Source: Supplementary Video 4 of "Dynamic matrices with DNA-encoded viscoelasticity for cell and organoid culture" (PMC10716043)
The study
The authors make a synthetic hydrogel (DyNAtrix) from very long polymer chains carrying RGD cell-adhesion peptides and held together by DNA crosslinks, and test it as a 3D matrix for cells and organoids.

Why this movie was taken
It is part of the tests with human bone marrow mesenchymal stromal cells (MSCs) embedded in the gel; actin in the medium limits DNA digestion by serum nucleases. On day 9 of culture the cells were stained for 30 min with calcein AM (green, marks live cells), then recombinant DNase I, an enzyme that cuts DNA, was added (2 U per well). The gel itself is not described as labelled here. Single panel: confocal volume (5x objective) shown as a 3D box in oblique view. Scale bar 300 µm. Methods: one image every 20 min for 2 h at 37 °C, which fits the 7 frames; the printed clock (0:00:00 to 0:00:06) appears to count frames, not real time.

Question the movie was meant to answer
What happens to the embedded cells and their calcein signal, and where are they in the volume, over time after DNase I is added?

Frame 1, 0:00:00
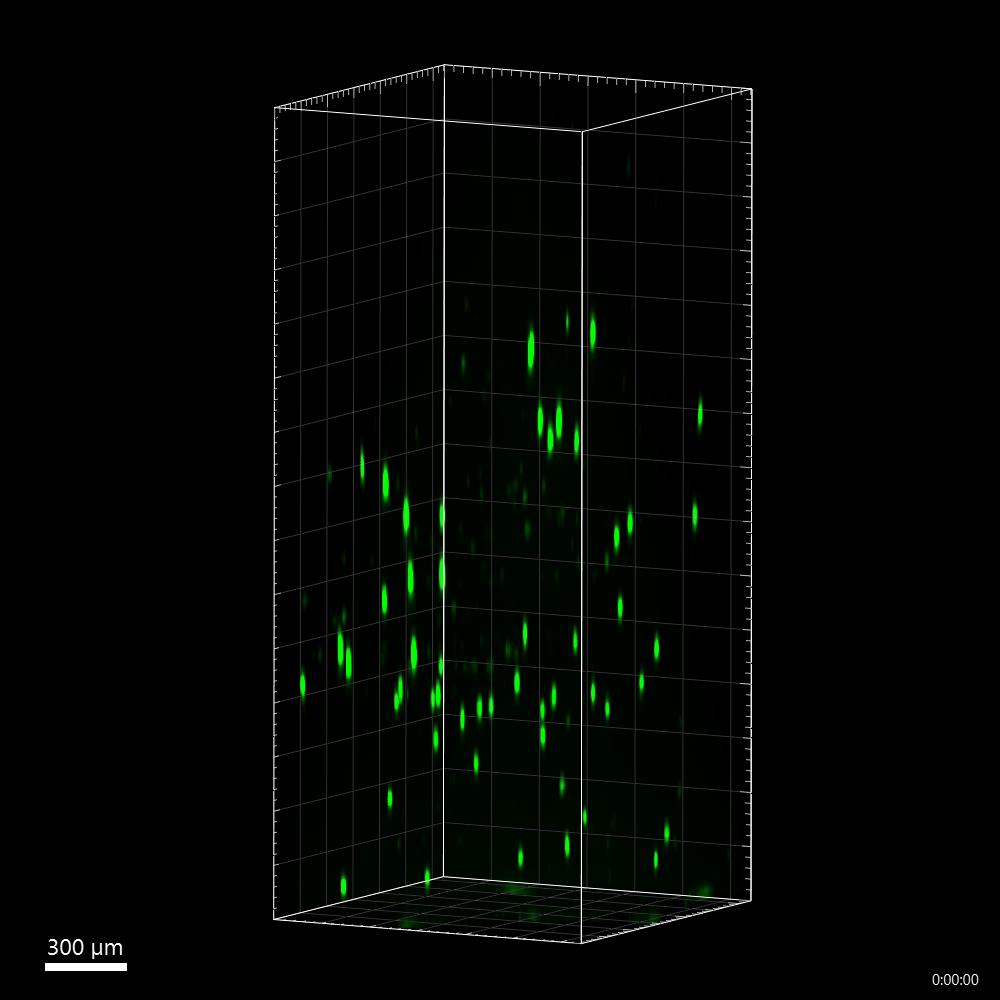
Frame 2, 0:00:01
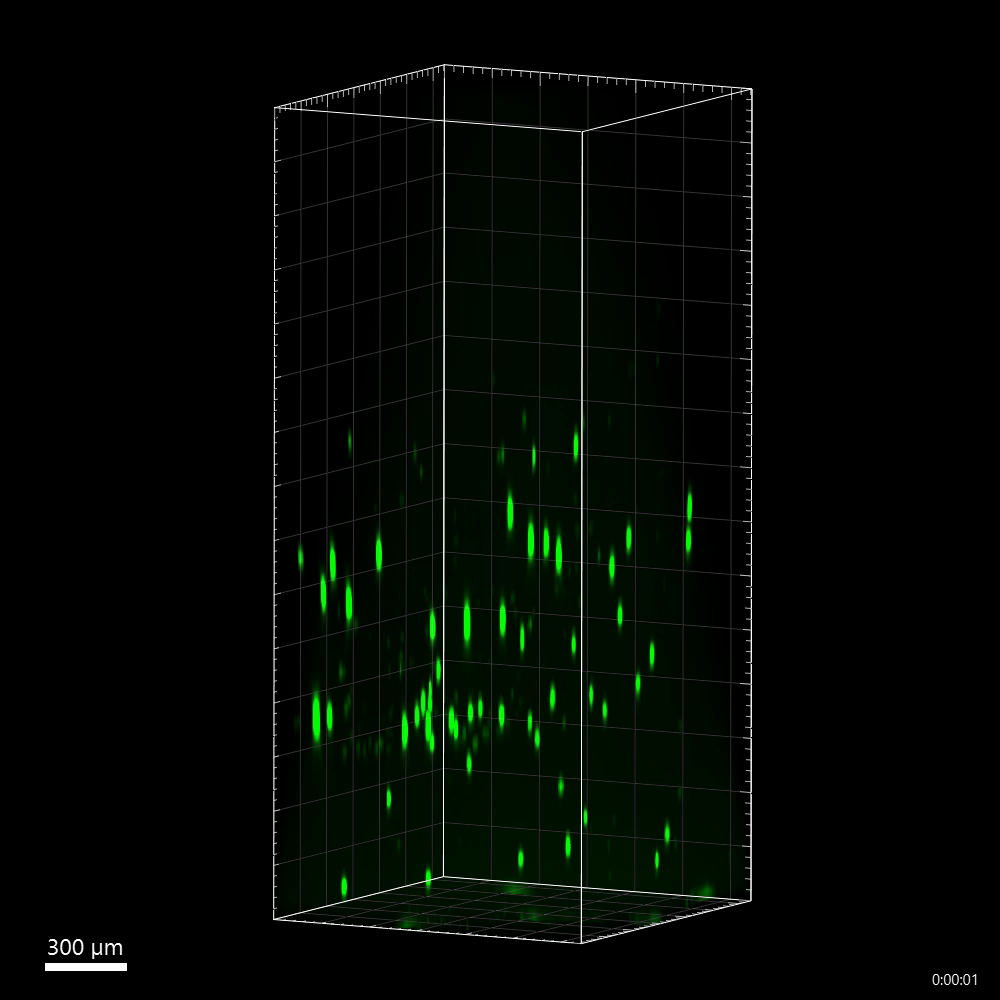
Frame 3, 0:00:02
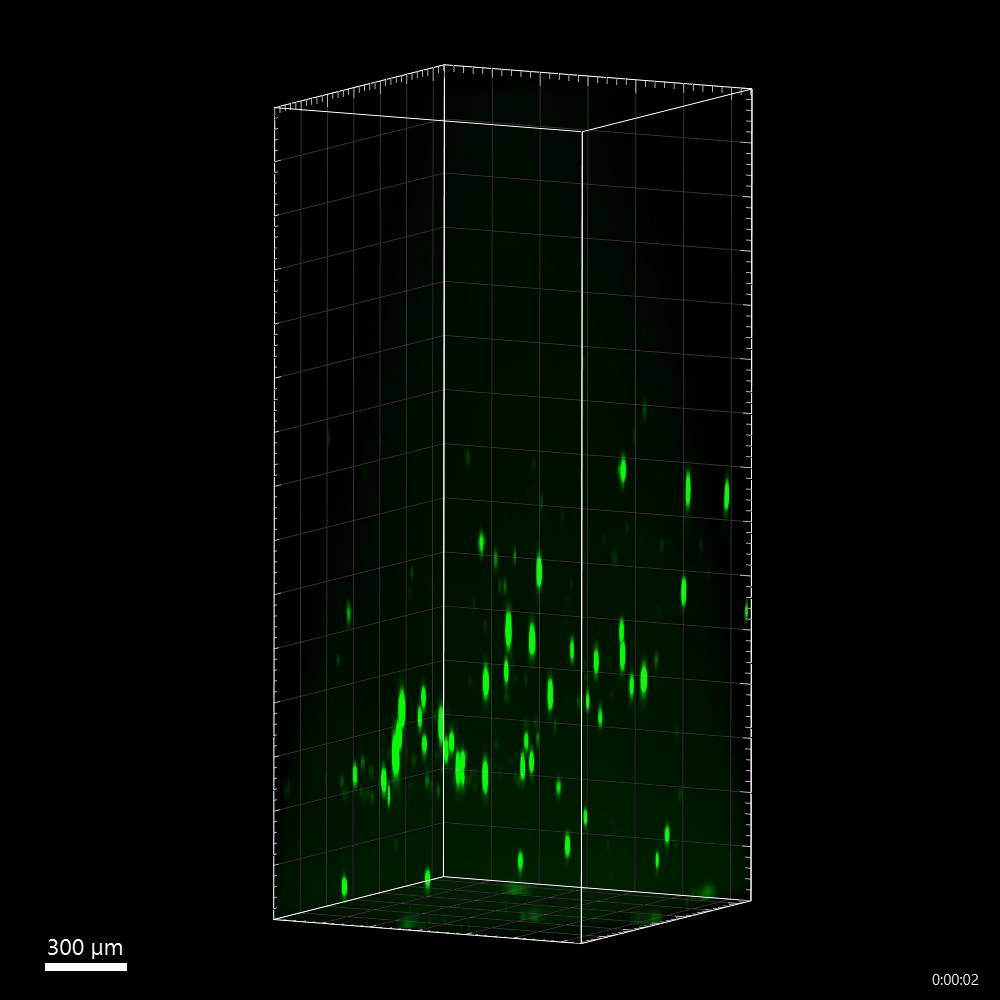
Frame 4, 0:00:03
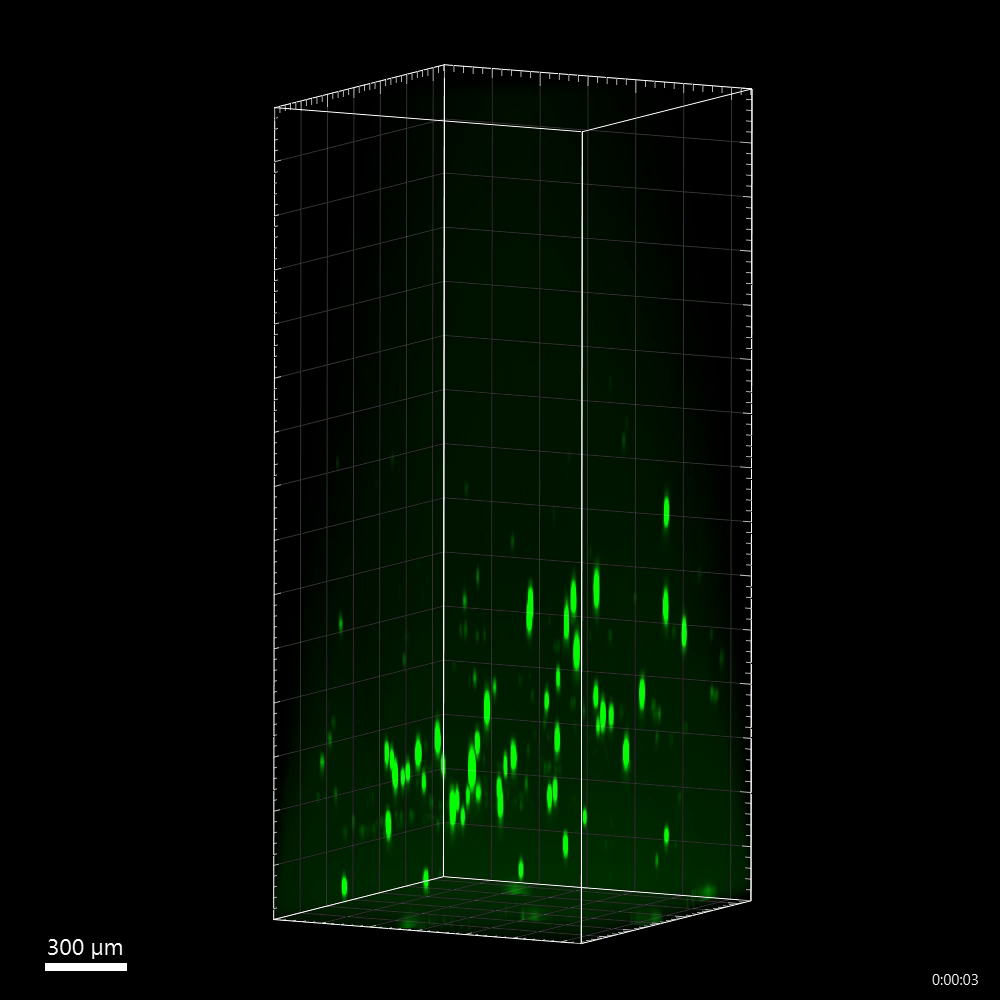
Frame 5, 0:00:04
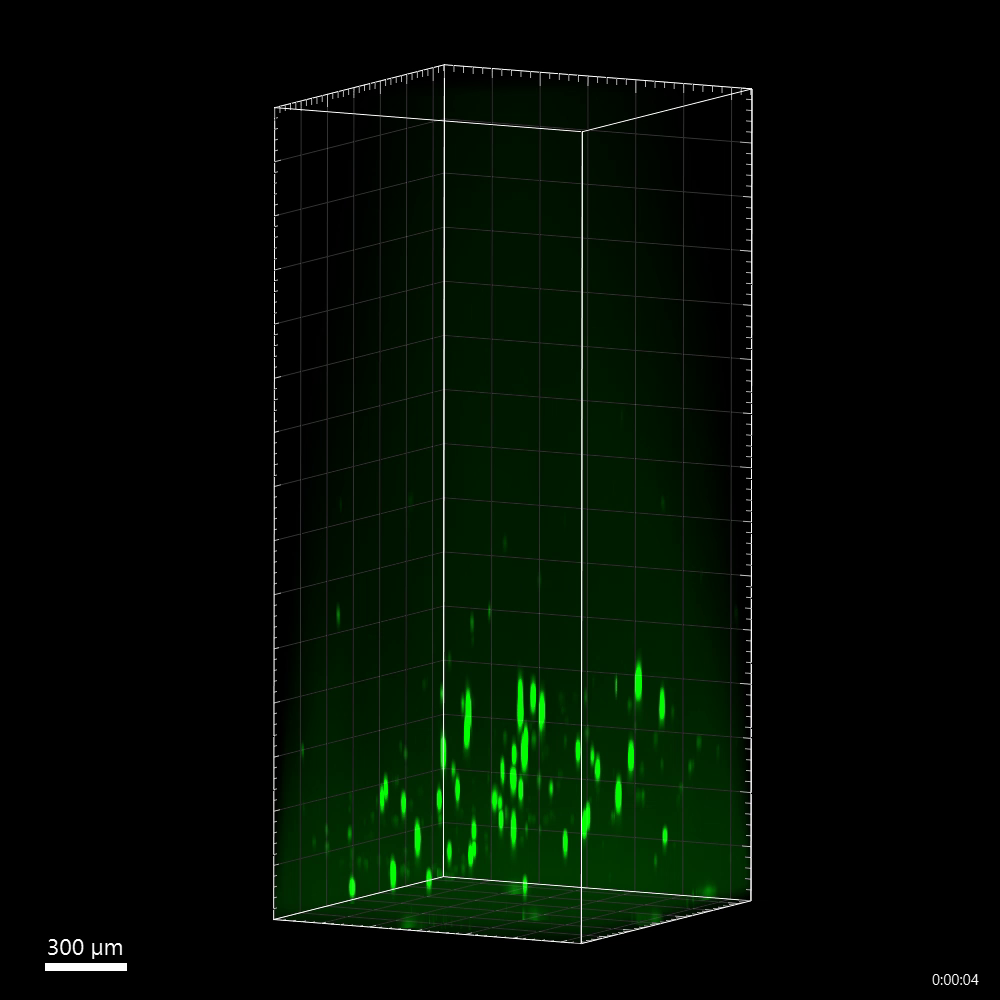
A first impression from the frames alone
Two cells keep their positions for the whole digestion while the surrounding population is released. Frames: both bright objects stay within a few pixels of their starting positions in all seven frames, even after cells from above have passed to similar or lower levels and another low central cell has left. Knowledge: once its DNA crosslinks are cut, the gel should not carry a cell. Inference: these cells sit in matrix that DNase I does not dissolve on this time scale. It could be a pocket the enzyme has not reached, locally retained actin inhibiting DNase I, or a DNA-independent anchor such as pericellular matrix secreted over nine days. The last option would mean that cells can convert a DNA gel into partly DNA-independent support.

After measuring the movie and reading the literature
Two cells not yet released from dissolving gel
As an enzyme dissolved a DNA-based gel, one of nine low-lying cells, and probably a second, stayed put for two hours, most likely because the gel around them was not yet digested.

What cannot be tested comes first: the gel is unlabelled, no secreted matrix is stained, and no movie shows cells without DNase I or after 2 h. The cause of what follows is therefore inferred, from one well.

A gel held together by DNA should let go of its cells when DNase I cuts the DNA. The first reader noticed two low cells that stayed. Of nine bright low cells, one (A) certainly keeps its place in all seven frames, wandering about 3 px, like the fixed floor spots. A second (B) is in place in six frames; in frame 5 it merges with a larger object and it returns dimmer.

Are they unusual? Higher cells lose their place by frames 2 to 4. Of the nine low cells, eight or nine hold through frame 3, then they are lost one by one, leaving one or two at frame 7 depending on tolerance. Across all bright cells, deeper cells are held longer (Spearman 0.63). Staying still is thus what low cells do until release, and A and B are the last. One low neighbour faded in place, so loss is not always release. And 13 of 44 bright objects are still above B's screen level at frame 7.

Uneven digestion fits. The right side, where A and B lie, lags in frames 3 to 5. In Video 2 serum digests a gel, with no cells mentioned, mainly from one side and a block stands for 48 h. Only 2 U of enzyme was added, after culture with actin at a dose where the authors' probe is cut some 40 times more slowly. Fig. 5e shows low cells in place at 1 h and many suspended at 2 h.

Three results go against a simple version. Three cells lower on screen than A and B left earlier, so there is no clean top-down front. Among the nine, neither side nor height predicts release time (p 0.28, 0.23). The side-to-side lag is not significant at frames 6 and 7. Placing A about 0.3 mm up near the right face rests on a match to Fig. 5e of modest strength; B's depth is ambiguous.

I conclude that the cells most likely sit in gel not yet digested (about 75%). Secreted matrix is known from MSCs in other gels (PMC6170409), but here it would have to hold at most two of nine low cells and none of 43 higher ones. The paper reports gradual deconstruction without discussing held cells. The stillness is real for A, and ordinary.

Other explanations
1. Local actin protection: about 9%. For: actin present and strongly inhibits DNase I. Against/untested: no local actin measurement; text says DNase I overwhelmed the actin. In practice a sub-case of late digestion.
2. Secreted pericellular matrix or other DNA-independent anchor: about 5%. For: hMSCs secrete fibronectin-containing matrix in hydrogels (PMC6170409); nine days of culture. Against: at most 2 of 9 low cells and 0 of 43 higher bright cells stay; an anchor must reach a fixed surface about 0.3 mm away and none is seen; in Supplementary Fig. 12 MSCs in DyNAtrix up to day 7 look small and separate, weak evidence. Untested: no matrix stain, no day-1 comparison.
3. Adhesion to wall or strand: about 5%. For: right-side position. Against/untested: wall not shown.
4. Fixed artefact or debris: about 2%. Against: A and B look and dim like calcein cells; the fixed features are blurred floor spots.
5. Mistaken identity: under 1% for A; about 15% for B (f5 merge, dimming, depth ambiguous). This concerns the observation, not the cause.
6. Projection: others 'passing' may lie at another depth; it does not explain the stillness but weakens the contrast.
The remaining few per cent is unassigned.

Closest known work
Nearest: PMC10716043 (source, opened passages). Same movie; gradual DNase I deconstruction and release are reported. Left as new: only that 1, probably 2, of 9 low cells had not moved by 2 h, which follows from 'gradual'.
PMC6170409 (opened passages): hMSCs in hyaluronan-PEGDA gels build fibronectin-containing pericellular matrix. Same cell type; different gel, and the passages read do not test release after crosslink cleavage.
PMC13439265 (one passage opened; abstract opening): enzymatic degradation of DNA nanostar gels; nothing on held cells in what was read.
PMC12281480 (listing only): DNase I on a DNA gel raises mobility; no cells in the abstract opening.
No listing described cells held after DNase I digestion of a DNA gel (titles and abstracts only).

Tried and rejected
Stage drift: floor spots fixed to about 1-3 px. Chance coincidence: rejected for A, weakly open for B. Strict top-down front: rejected, lower cells left before A and B. Side of the well as predictor of release within the nine low cells: not significant. Fixing both cells in 3D from Fig. 5e: A fairly consistent, B ambiguous. Cell health from brightness: not usable, saturated display. Release of the neighbour at (656,860): rejected, it fades in place. Tests that cannot be run: labelled gel, matrix stain, day-1 or no-DNase cell control, imaging past 2 h.

